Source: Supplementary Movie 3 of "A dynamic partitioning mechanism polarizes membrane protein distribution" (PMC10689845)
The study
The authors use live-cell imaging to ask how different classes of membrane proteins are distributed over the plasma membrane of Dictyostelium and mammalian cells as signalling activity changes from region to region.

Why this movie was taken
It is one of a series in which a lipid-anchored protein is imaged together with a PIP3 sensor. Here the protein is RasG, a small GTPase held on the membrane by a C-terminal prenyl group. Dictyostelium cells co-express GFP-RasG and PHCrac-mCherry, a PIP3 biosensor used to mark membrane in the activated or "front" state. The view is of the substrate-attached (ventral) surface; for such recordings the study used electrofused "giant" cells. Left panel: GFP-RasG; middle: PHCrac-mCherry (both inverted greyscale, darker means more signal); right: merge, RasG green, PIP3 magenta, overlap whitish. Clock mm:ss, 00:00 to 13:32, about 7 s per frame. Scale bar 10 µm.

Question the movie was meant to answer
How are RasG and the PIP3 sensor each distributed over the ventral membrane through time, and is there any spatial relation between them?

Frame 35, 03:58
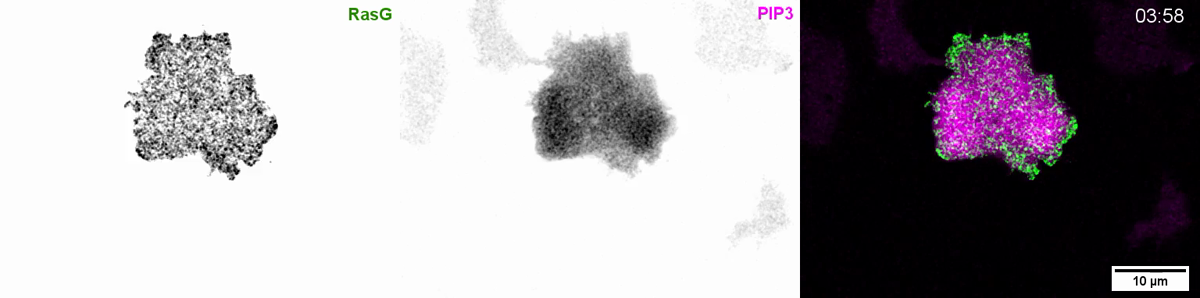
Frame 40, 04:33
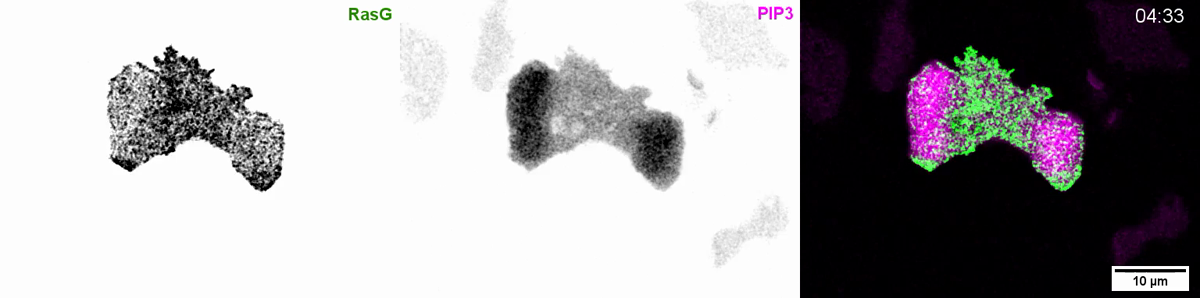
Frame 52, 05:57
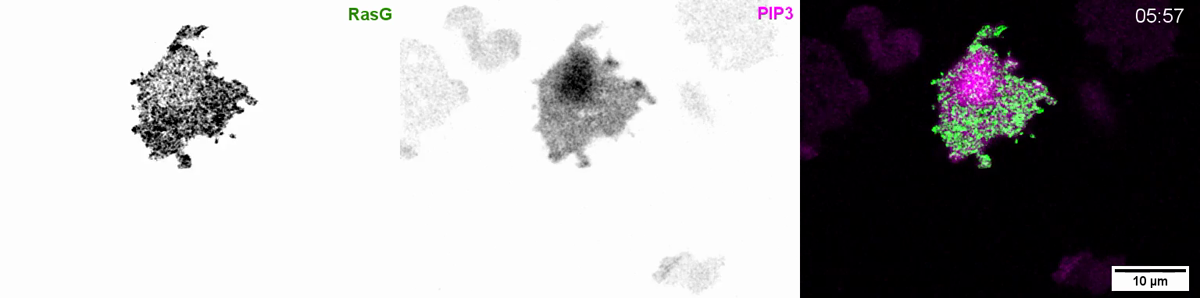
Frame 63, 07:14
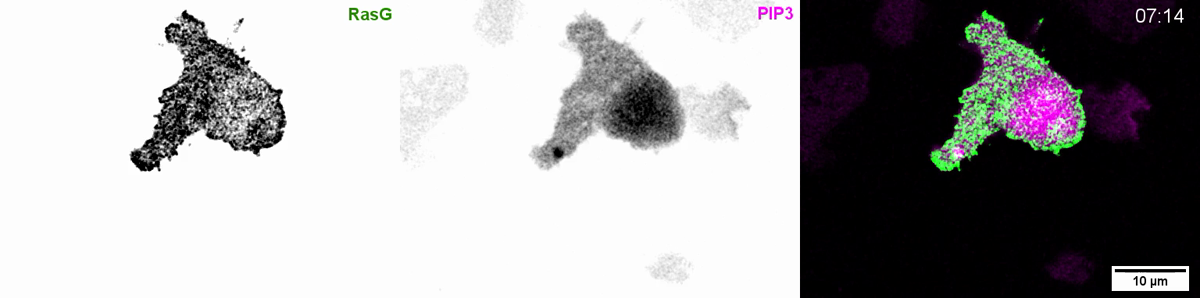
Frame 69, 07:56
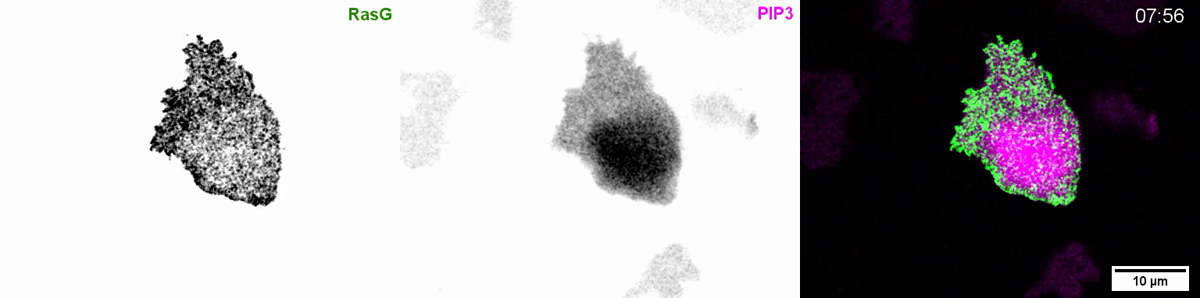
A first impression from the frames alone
A zone low in both signals trails retreating PIP3 before RasG refills it. Frames show wedges beside the front border that have lost PHCrac but are not yet RasG-dense, then fill while still attached. The notes measure a RasG half-rise about 6-11 s after PHCrac's half-fall. Simple two-state complementarity does not predict this. It may be an intermediate, perhaps refractory, membrane state, or the time RasG needs to diffuse in or rebind (inference). Refilling that sweeps inward from the back side would favour lateral diffusion. Refilling everywhere at once would favour changed local binding or cytosolic exchange.

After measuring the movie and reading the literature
Ras refills old fronts almost without delay
In the one cell filmed, RasG returns about one 7-second frame after a PIP3-rich front fades, but most of the pale zone beside the front is also present at borders that stand still or advance, and only one of the three cited episodes holds up as a trailing patch.

A front on the ventral membrane is rich in PIP3 and poor in RasG. The reader saw that when PIP3 leaves, membrane seems briefly empty of both, and proposed an intermediate, perhaps refractory, state. A membrane dye, faster imaging and replicate cells would be needed to show such a state; none is available, and the uniform-protein control, cAR1, was not clean.

In this one cell the timing number is right: pixels losing PHCrac regain RasG about 1.15 frames (8 s) later. Two comparisons change its meaning. Where PIP3 arrives, RasG falls about 1.4 frames before PHCrac rises, though from only 10 frames. And the pale shoulder outside the PIP3 border occurs at retreating, static and advancing borders (139, 143 and 145 grey levels at 1.2 µm, against about 169 deep in the back). Just-vacated membrane has no less RasG than membrane about to activate at equal PHCrac, and correlation peaks at zero lag. Against this, falling pixels at low PHCrac are dimmer than steady ones (152 v 170), so a small refill delay is real.

Of the three cited episodes, one holds. At 03:58-04:12 RasG does return a frame or two after PIP3 collapses, but membrane that had been back throughout was equally dim (111 v 116) and brightened with it: a whole-footprint dip, from redistribution or focus. The flank at 09:55-10:16 is a genuine patch (122-138 v 190-201). The 10:37 case is weak. In the single testable cohort no inward sweep was seen, which does not exclude diffusion.

The same measures were run on sister movies, one per protein. In 3 of 3 (PKBR1, Gβγ, PKBR1-N150) the protein trails PIP3 by 2-3 frames; PKBR1 is 112 just after a wave and 165 just before one. But cAR1 also lags weakly (151 v 162), PKBR1 and N150 lag with the same sign on rise and fall as a channel offset would, and some age curves are not monotonic. Protein specificity is therefore a lead, not a result.

The text and Fig. 1 report complementarity only. In peer review the authors reported no lag for any back protein at 7 s per frame, without excluding one. Delayed return of PTEN after PIP3 loss is already published (PMC6432713); what remains new is the late return in lipid-anchored proteins.

Verdict: for RasG a small lag, seen; a broader exclusion footprint, seen in one cell; its cause, and any special membrane state, untested.

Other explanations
1. Distinct intermediate or refractory state. RasG about 0.15: the lag exists and 1 of 3 episodes shows a patch, but there is no rise-fall deficit. Untested in the other proteins.
2. Lateral refill time. RasG about 0.25 as a contributor: no sweep in the single testable cohort. For PKBR1/Gβγ plausible: photoconverted molecules stay in the membrane and move laterally.
3. Fixed inter-channel offset. Cannot alone give RasG +1.15 on fall and -1.36 on rise. NOT excluded as part of the sister-movie lags: PKBR1 +1.23 and +1.40, N150 +0.95 and +0.98 have the same sign both ways, as an offset would give; it cannot produce a tail of many frames.
4. Focus, adhesion or topography. Likely contributes to frames 34-37, though a real fall in ventral RasG when PIP3 covers the base is not excluded. cAR1 is also lower in just-vacated membrane (151 v 162).
5. Display non-linearity. RasG is flat over mid-range PHCrac and rises only below about 115-130, so half-crossings differ even without delay.

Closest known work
Nearest: PMC6432713 (opened), Fukushima 2019: in travelling waves the PTEN increase follows the PIP3 decrease (crescent-shaped phase diagram, crediting Arai 2010). Same: a back protein returns late. Differs: PTEN exchanges with cytosol, not lipid-anchored. It also gives PIP3 trailing Ras-GTP by about 0.9 s, right sign but too short for RasG's lead on the rise.
PMC6203803 (opened by keyword): PTEN/PIP3 bistability; PTEN only.
PMC10689845 (source, opened): same movies; states no detectable lag.
PMC3199247, PMC2851664, PMC8855053: search results only, not opened.
Left as new: a late return measured for lipid-anchored proteins, one movie each, with an unclean cAR1 control.

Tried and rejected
Rejected for RasG: fixed channel offset as sole cause; duplicate frames; saturation as main cause; a trail confined to retreating borders; inward sweep in the frame-36 cohort. Repeating the age test without frames 31-40 shrank the first-frame deficit at 3-6 µm from 135 to 162 against about 176.
Positive check: the same measures find large lags in PKBR1, where a wake is visible by eye.
Against the sister-movie wake: cAR1 lags too; at 3-6 µm the age curves are not simple refilling (PKBR1 118, 137, 140, 130, 128, 136, 150, 144; N150 161, 150, 142, 135, 138, 144, 160, 178), and Gβγ at 1.5-3 µm falls from 124 to 96 at 15-25 frames. The 'just fell v about to rise' contrast may be inflated by accumulation ahead of waves, which the paper describes for its simulated anchored protein. Gβγ has too few rises (3-4 frames).
Not run: the static/advancing-border test in sister movies; per-cell statistics (their masks hold several cells). Frames are not independent, so errors are optimistic.

